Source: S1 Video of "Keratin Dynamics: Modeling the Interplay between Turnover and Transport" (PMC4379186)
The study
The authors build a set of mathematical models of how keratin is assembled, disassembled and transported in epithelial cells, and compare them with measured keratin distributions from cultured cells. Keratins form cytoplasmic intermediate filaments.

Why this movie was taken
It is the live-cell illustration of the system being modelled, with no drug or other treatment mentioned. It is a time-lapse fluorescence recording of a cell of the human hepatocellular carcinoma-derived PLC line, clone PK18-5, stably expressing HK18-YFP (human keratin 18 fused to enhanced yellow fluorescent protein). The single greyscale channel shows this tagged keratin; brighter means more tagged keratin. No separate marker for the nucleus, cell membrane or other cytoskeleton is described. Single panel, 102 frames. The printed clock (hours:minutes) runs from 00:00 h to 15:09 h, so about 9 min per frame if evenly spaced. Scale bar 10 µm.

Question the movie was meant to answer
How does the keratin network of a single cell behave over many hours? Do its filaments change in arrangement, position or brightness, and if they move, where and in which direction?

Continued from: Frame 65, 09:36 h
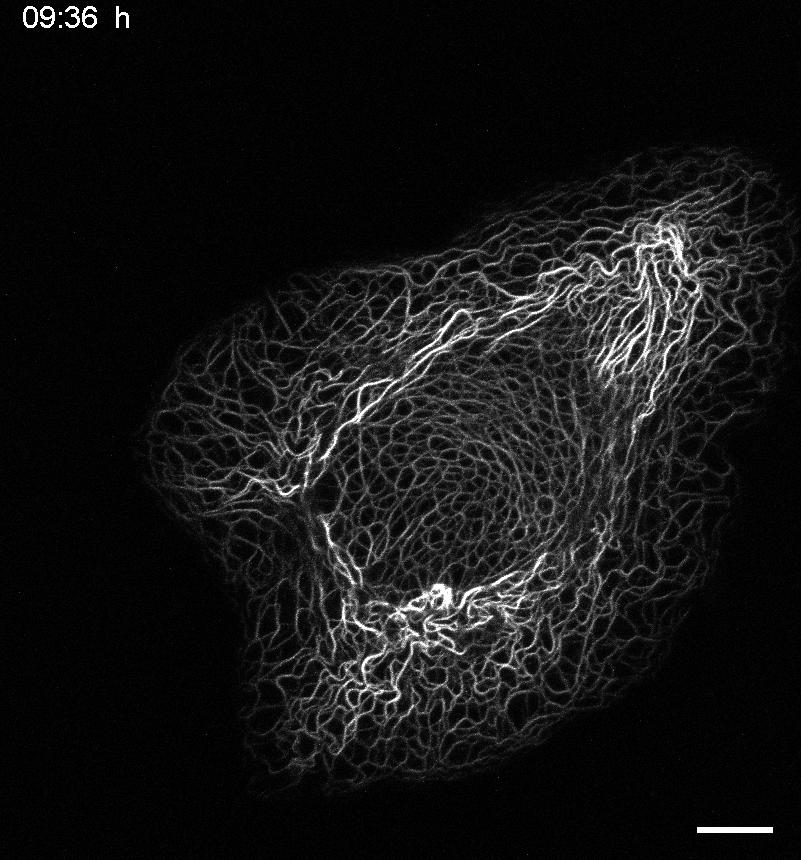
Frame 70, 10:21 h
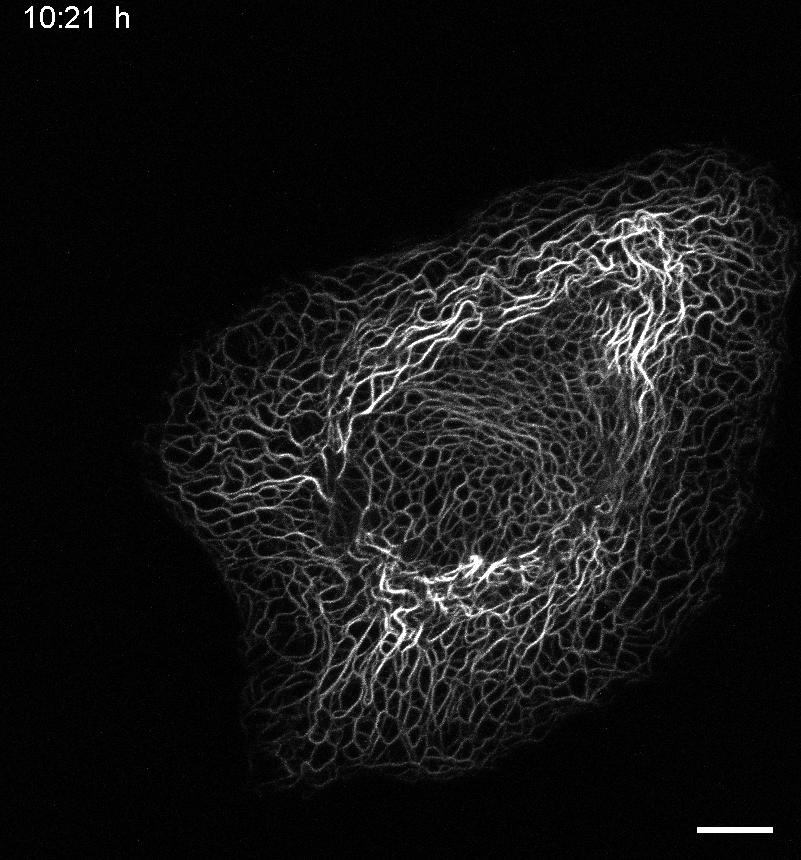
The cell's nucleus, inferred from its keratin cage, speeds up slightly toward the new corner, by about 4 µm, and compresses the network ahead. The compact tangle on the trailing border moves steadily by about 5-6 µm, more than the cage centre. Part of this difference is a turn of the cage mesh by about 5°, mostly after 09:54 h; some shortening of the cage may add to it. Mesh over it packs into parallel arcs roughly perpendicular to travel, as compression would produce. The fan of cables becomes wavier and its convergence node spreads, suggesting that the line of tension there has slackened.

Behind, old-front mesh follows inward by 6-8 µm, at least as fast as the trailing border leaves. It narrows sideways into elongated meshes pointing at the cage without lengthening, so converging inward flow explains the alignment better than stretch. Beside the old pointed corner, a bright border cable fragments into short, fainter pieces by about 10:03 h and the gap widens; local tearing, unbundling or disassembly could explain this. Mesh there moves in by about 7 µm past a margin that retreats about 1 µm or less.

The rear cable separates into wavy strands, again reversible bundling. On the opposite flank, the notch beside the new corner fills as the margin spreads 2-4 µm with connected mesh, probably through local assembly plus spreading.

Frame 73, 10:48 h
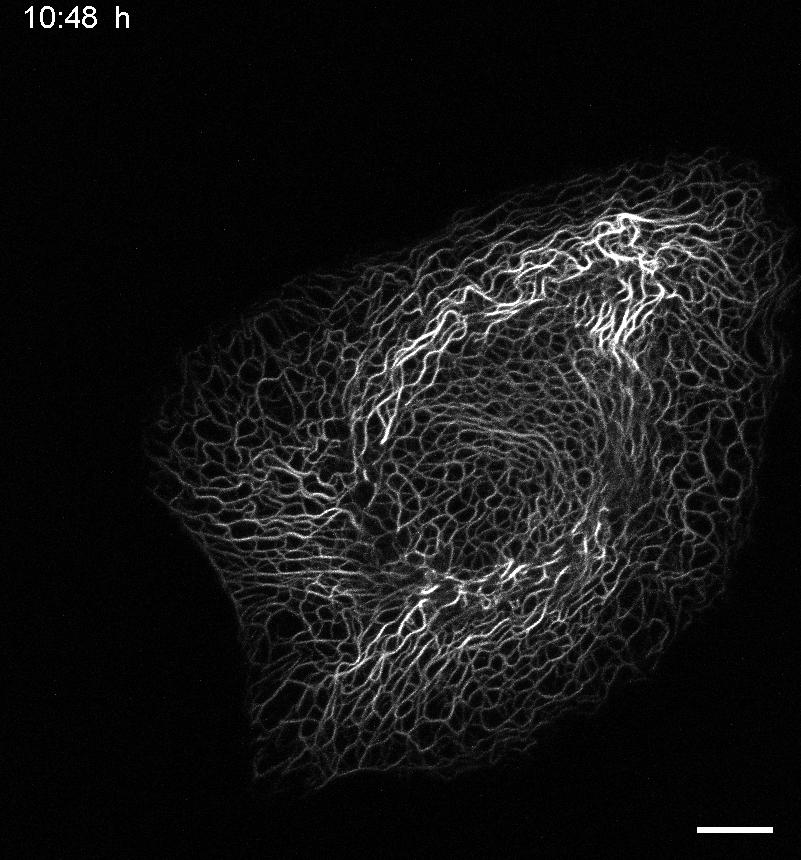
The cell now turns its perinuclear keratin network, probably along with the nucleus, while the cage stops advancing toward the new corner and instead shifts about 2.5 µm toward the flank between that corner and the old front. The tangle on the old-front border travels about 4 µm. The hooked rear cable slips about 2.5 µm toward the old pointed corner, while its end there slides about 4 µm toward the old front. The cage's arcs turn by roughly 10° in the same sense. Off-centre actomyosin pull or dynein on microtubules could supply the torque.

The outer network neither stays fixed nor turns as a whole: it keeps moving inward. Mesh toward the old pointed corner moves about 6 µm, inward and partly sideways with the turning cage, and old-front mesh moves 2-3 µm, past margins that barely move. Crumpled old-front filaments straighten into oblique cables and strands near the old pointed corner align in parallel. Both zones narrow sideways without lengthening, so convergence and shear explain the alignment without requiring an anchored, stretched lamella.

At the new corner, the fan's base moves about 3 µm rearward and toward the cell centre, while the node curls into a loop. Rotation and slack could contribute to this as well as inward transport.

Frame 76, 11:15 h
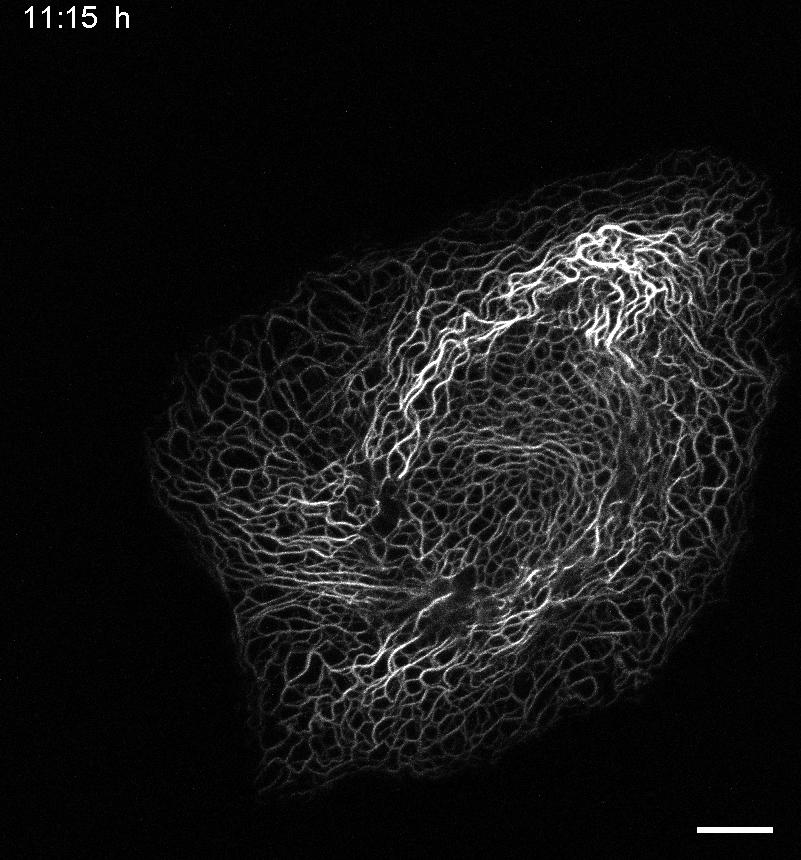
The cell's perinuclear keratin cage keeps rotating in the same sense, by roughly another 5-10°, and shifts about 3 µm toward the old front and the flank between it and the new corner. The rear cable's free end slides steadily by about 5 µm along the cage border, so the inner network moves largely as a connected shell, probably with the nucleus.

The outer margins barely move, but the mesh inside them keeps drifting inward by about 2-5 µm on every side. Between this flow and the turning cage the network shears. Straight oblique filaments appear behind the receding rear cable, where the mesh lengthens by about a quarter, suggesting tension. On the old-front border, short tangled pieces become longer, parallel strands, mainly as the mesh narrows sideways, while small keratin-poor gaps open there and beside the old pointed corner. Pulled-apart mesh, an intruding organelle or filaments leaving focus could explain these gaps.

At the new corner, the convergence node moves 2-3 µm inward and becomes more tightly looped and brighter. Its surrounding mesh moves with it and the nearby margin does not follow, so this fits inward transport better than recoil of the node alone, with bundling explaining the brightness without new synthesis.

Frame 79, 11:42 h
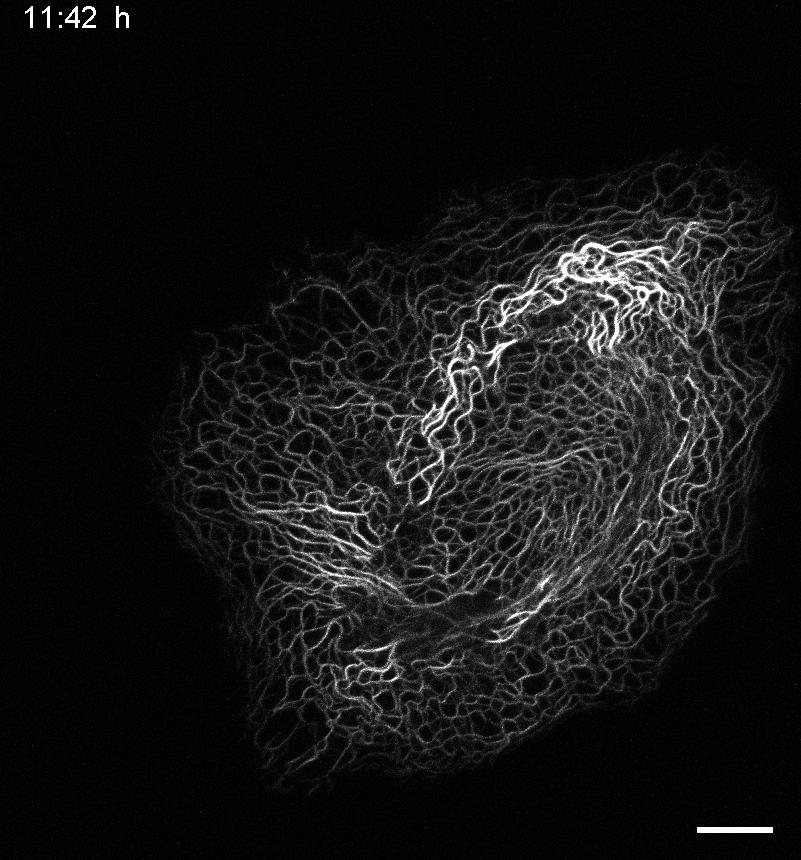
The cell's perinuclear keratin cage now travels more than it turns: it shifts about 4 µm toward the old front and the flank between it and the new corner, while its arcs turn only about 3-6° further in the same sense. The rear cable's free end moves fairly steadily by about 4.5 µm, mostly because the cage carries it. The short filament tufts just outside the cage at the new corner barely move, so the outer network is not carried along with it.

Between cage and outer network, on the old-front side and the adjoining flank, a diffuse band with fine filaments aligned along the cage border widens into a slip zone, as shear and compression by the moving cage would produce. The thick old-front cables there shorten and break into remnants, mostly by 11:33 h; unbundling, tearing or disassembly could explain this. Strands toward the old pointed corner tilt and straighten, probably drawn along by the cage.

The rear cable instead kinks and loses continuity toward the new corner, suggesting slack: it is probably carried along, not pulled from its free end. The convergence node moves another 3-3.5 µm inward, within a general inward drift of the outer mesh by 1-5 µm, while faint mesh spreads outward along the rear flank.

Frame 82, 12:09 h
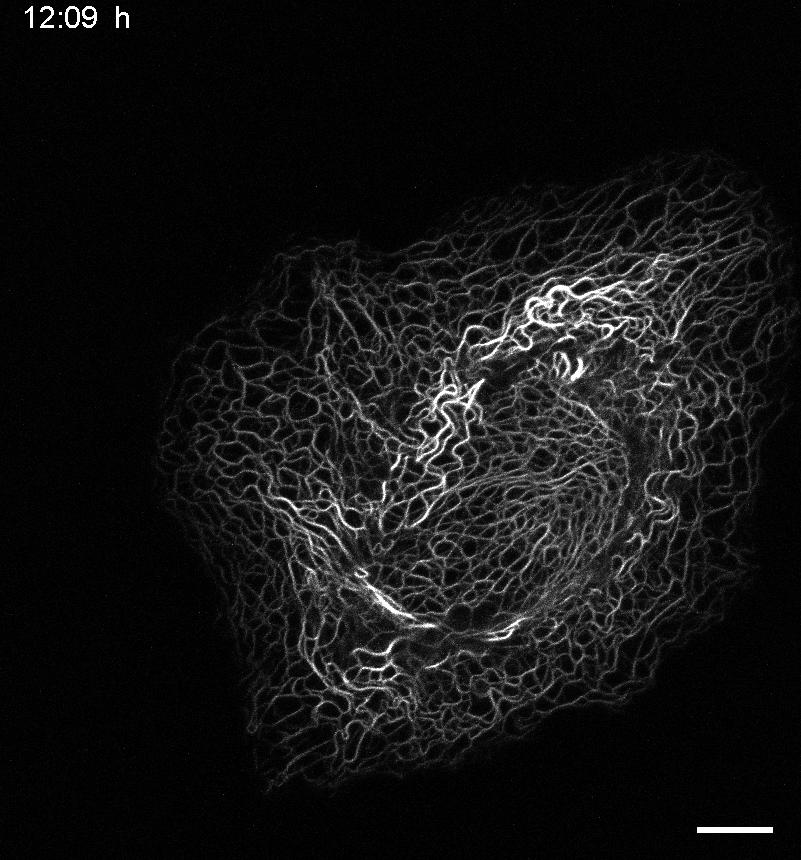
The cell now hauls its outer keratin inward from the new corner, while the perinuclear cage nearly stops turning and shifts about 2.5 µm toward the old front. The convergence node moves steadily by about 7 µm and the tufts inside it by 5-7 µm, and mesh nearer the corner follows by about 5 µm. This outpaces the cage and the nearby visible margin stays put. Such a broad, steady movement favours true inward transport over recoil, although release of a local hold may have let it speed up; the tufts, immobile earlier, have been released.

Between node and margin, mesh elongates by roughly 10-15% into filaments pointing to the corner, because the node outruns the mesh behind it. Below the tufts, connections give way to short pieces and diffuse signal, and a long flank cable curls into loops, suggesting severed links and lost tension. The rear cable crumples as its node end travels farther than its free end.

On the old-front side, the diffuse slip zone narrows. By 12:00 h, strands from the old pointed corner gather along the cage border into a bright, smooth bundle, probably by compression, as mesh from that corner moves in by about 4 µm, rather than by synthesis. Connected mesh also fills an expanding rear lobe.

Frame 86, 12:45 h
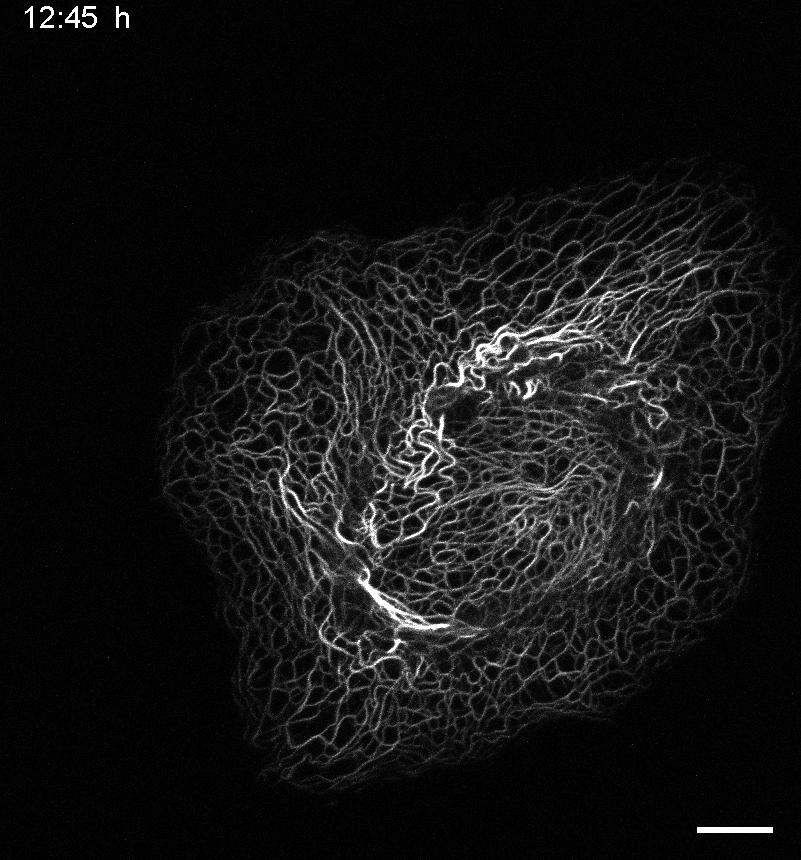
The cell keeps hauling keratin in from the new corner, and the material now piles up against a perinuclear cage that hardly moves but resumes turning, by about 7-9° in its earlier sense. The convergence node travels about 9 µm, the tufts about 6-7 µm and the mesh between node and corner about 8 µm, so nearly the whole sheet slides inward together while the visible new-corner margin stays nearly fixed. Filaments still fill the edge it leaves. Sustained inward transport, probably through actomyosin, therefore dominates over cage movement and over recoil of the node.

The rear cable's node end advances about 6 µm but its free end only 1-2 µm, so it crumples into tight loops. Mesh rings near the old pointed corner hardly move, whereas mesh toward the incoming node shifts 2-3 µm and its smooth arcs develop kinks, as local compression would produce.

The filaments between node and corner stay aligned as the sheet narrows sideways, and rear-flank mesh draws into parallel curved strands. On the flank between new corner and old front, the looped cable shrinks after 12:18 h to a short rod; unbundling, disassembly or loss of focus could explain this, although mesh near the edge there is intact, moving 4-7 µm inward with fresh fine mesh behind it. The smooth border bundle thickens in place, probably by merging.

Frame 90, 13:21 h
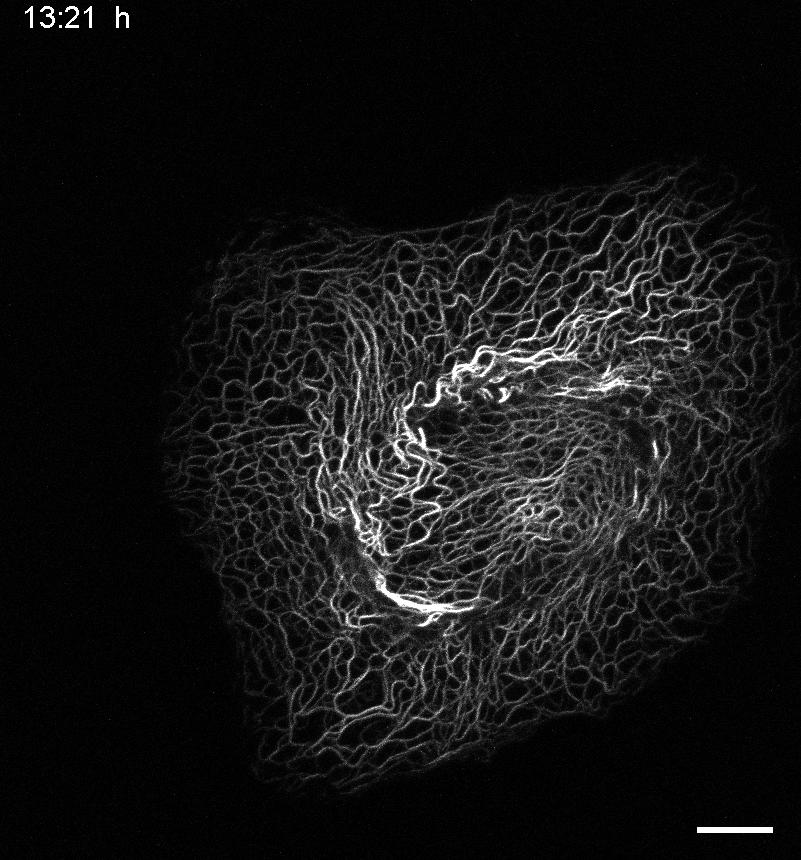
The cell's keratin now converges on the perinuclear cage from every side, and the cage keeps turning in its earlier sense by about 10° around a nearly stationary centre. The smooth border bundle slides 2-4 µm along the old-front border and swings with it, while the rod on the opposite flank moves about 4 µm toward the new corner. Fine filaments align along the border beside the rod, again suggesting shear.

Hauling of the bundles from the new corner slows: the node and tufts travel only 3-4 µm, but the mesh behind them still moves in by about 6 µm and catches up. Filaments there, previously drawn straight, become wavy and zigzag while the margin barely moves, as expected when the following mesh is compressed and peripheral tension relaxes. By 13:21 h, strands there gather into a brighter bundle against the cage.

Toward the old pointed corner, a thick cable moves steadily inward by about 4 µm and crumples against the rear cable's free end, with fine mesh following by 5-6 µm, although the nearby margin stays put. The old front and the opposite flank show similar inward drift of 4-6 µm, so true inward transport runs around most of the cell. Connected mesh remains at every margin, through spreading or local assembly.

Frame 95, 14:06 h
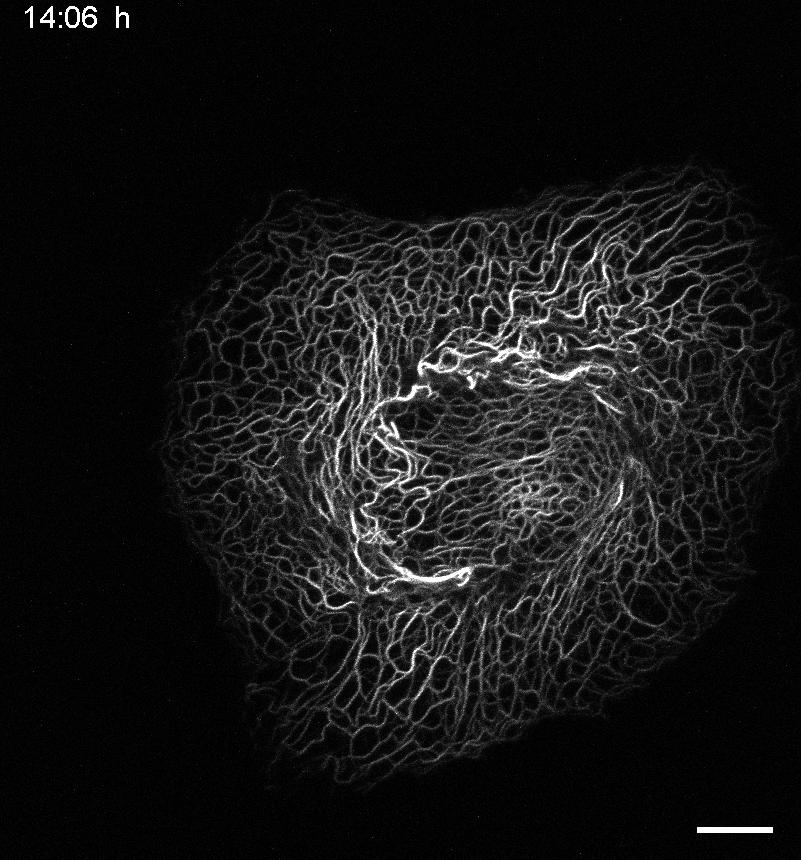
The cell's perinuclear keratin cage keeps turning in the same sense, by about 5-10°, while moving about 2.5 µm toward the rear margin, gauged from its central rings. The smooth border bundle moves in about 4-5 µm from the old front, and the node-side bundle slides 4-5 µm along the rear border toward the old pointed corner.

The cage also widens: the crumpled rear cable's free end moves about 3 µm toward the old pointed corner, and mesh behind it straightens. Incoming cables on that flank meet this border and form a nearly continuous rim, probably by compression and merging.

Ahead of the moving cage, the bundle formed by 13:21 h separates into loops and kinked strands, mostly by 13:48 h, another reversible bundle. Behind it, old-front mesh draws into parallel strands pointing at the cage. A recognisable squiggle there travels nearly 9 µm inward, faster than the cage recedes, and the mesh narrows sideways without lengthening, so inward flow converging on the border, not stretch against an anchored lamella, explains the alignment. Strands near the new corner straighten again as their mesh streams in by about 8 µm. The margins behind these streams barely move, and the rear lobe spreads about 2 µm with connected mesh, through spreading or local assembly.

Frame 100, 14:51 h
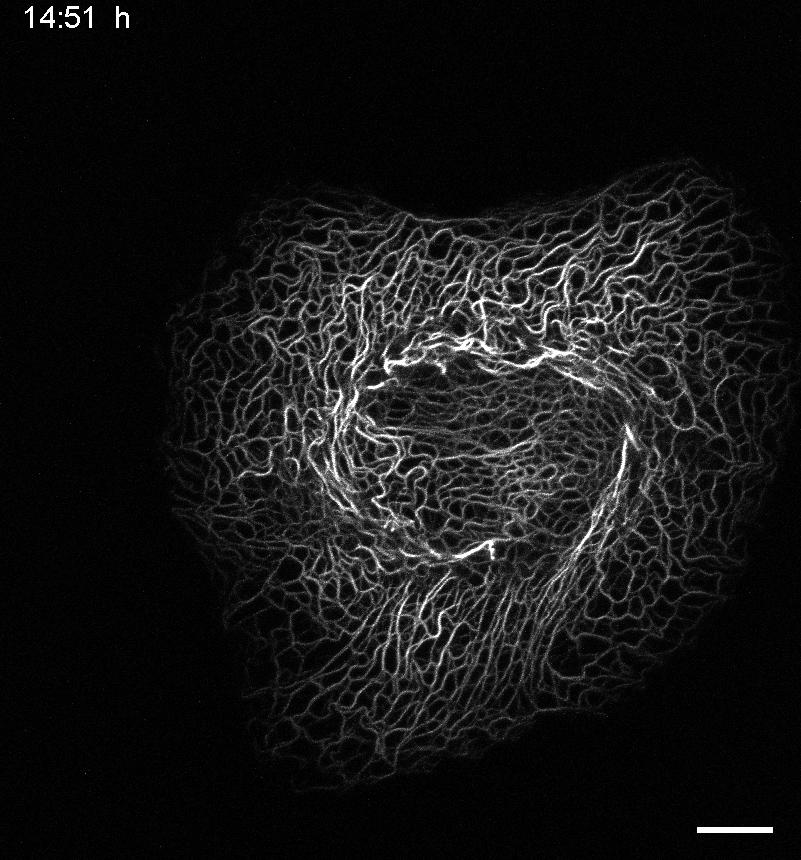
The cell's perinuclear keratin cage shifts about 2.5 µm toward the rear margin, gauged from its central mesh, while turning only a few degrees further in the same sense. Its border moves more than its interior: the rear cable's free end slides about 4 µm toward the old pointed corner, the smooth border bundle's end a similar distance toward the new corner, and the rod on the flank between old front and new corner about 4 µm toward the rear. Rotation and translation are therefore mixed, with the rim slipping around the interior.

Behind that rod, strands from the old-front lamella straighten and gather from about 14:24 h into a long, bright bundle. The mesh around them moves in by 4-6 µm and narrows sideways by almost half without lengthening, so filaments flowing toward the cage probably crowd and merge there; this could explain the brightness without synthesis.

The cage also lengthens into an oval toward the old pointed corner. Cables there pack into its rim against mesh arriving from that corner, while the smooth bundle's limb on that side separates into fainter strands. Bundling again looks reversible and local. Around the cell, outer mesh moves in by 3-8 µm while the margins change little and stay filled, so the network is continuous but not static.

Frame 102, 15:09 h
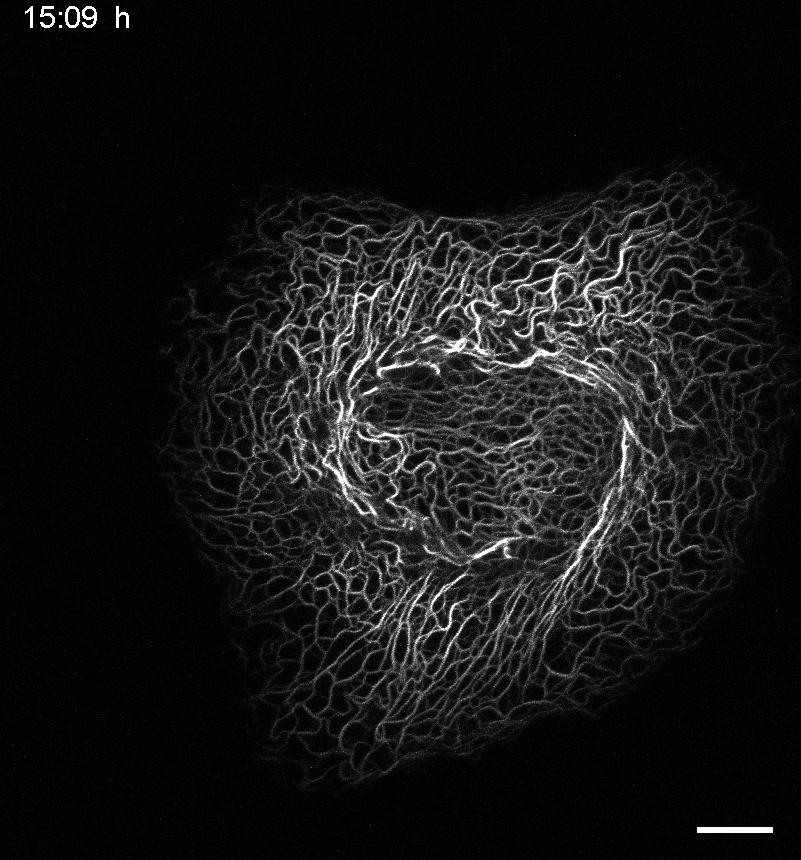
The cell's perinuclear keratin cage turns only 2-3° further in the same sense, while its centre and the outer margins stay nearly still. The smooth border bundle's hooked end slides about 2-3 µm toward the new corner, whereas the rear cable's free end and the rod each move only about 1-1.5 µm. The bright bundle behind the rod persists and tightens, consistent with continued inward crowding of old-front filaments. Within these 18 minutes the outer mesh still moves in by 1-4 µm on every side.

Near the old pointed corner, rim cables on the old-front side shift about 2 µm inward and merge. Diffuse signal replaces mesh just outside them, probably another slip zone, although focus could contribute. Strands near the new corner buckle into thick waves, as arriving mesh is compressed against the cage, and a long strand over the cage loosens into mesh.

The recording ends with the network continuous: its filaments are repeatedly transported, bundled and unbundled. Inward movement is well supported around the whole cell. Margins that stay filled despite this outflow argue for assembly near the edge, but assembly and subunit recycling themselves remain inferred.

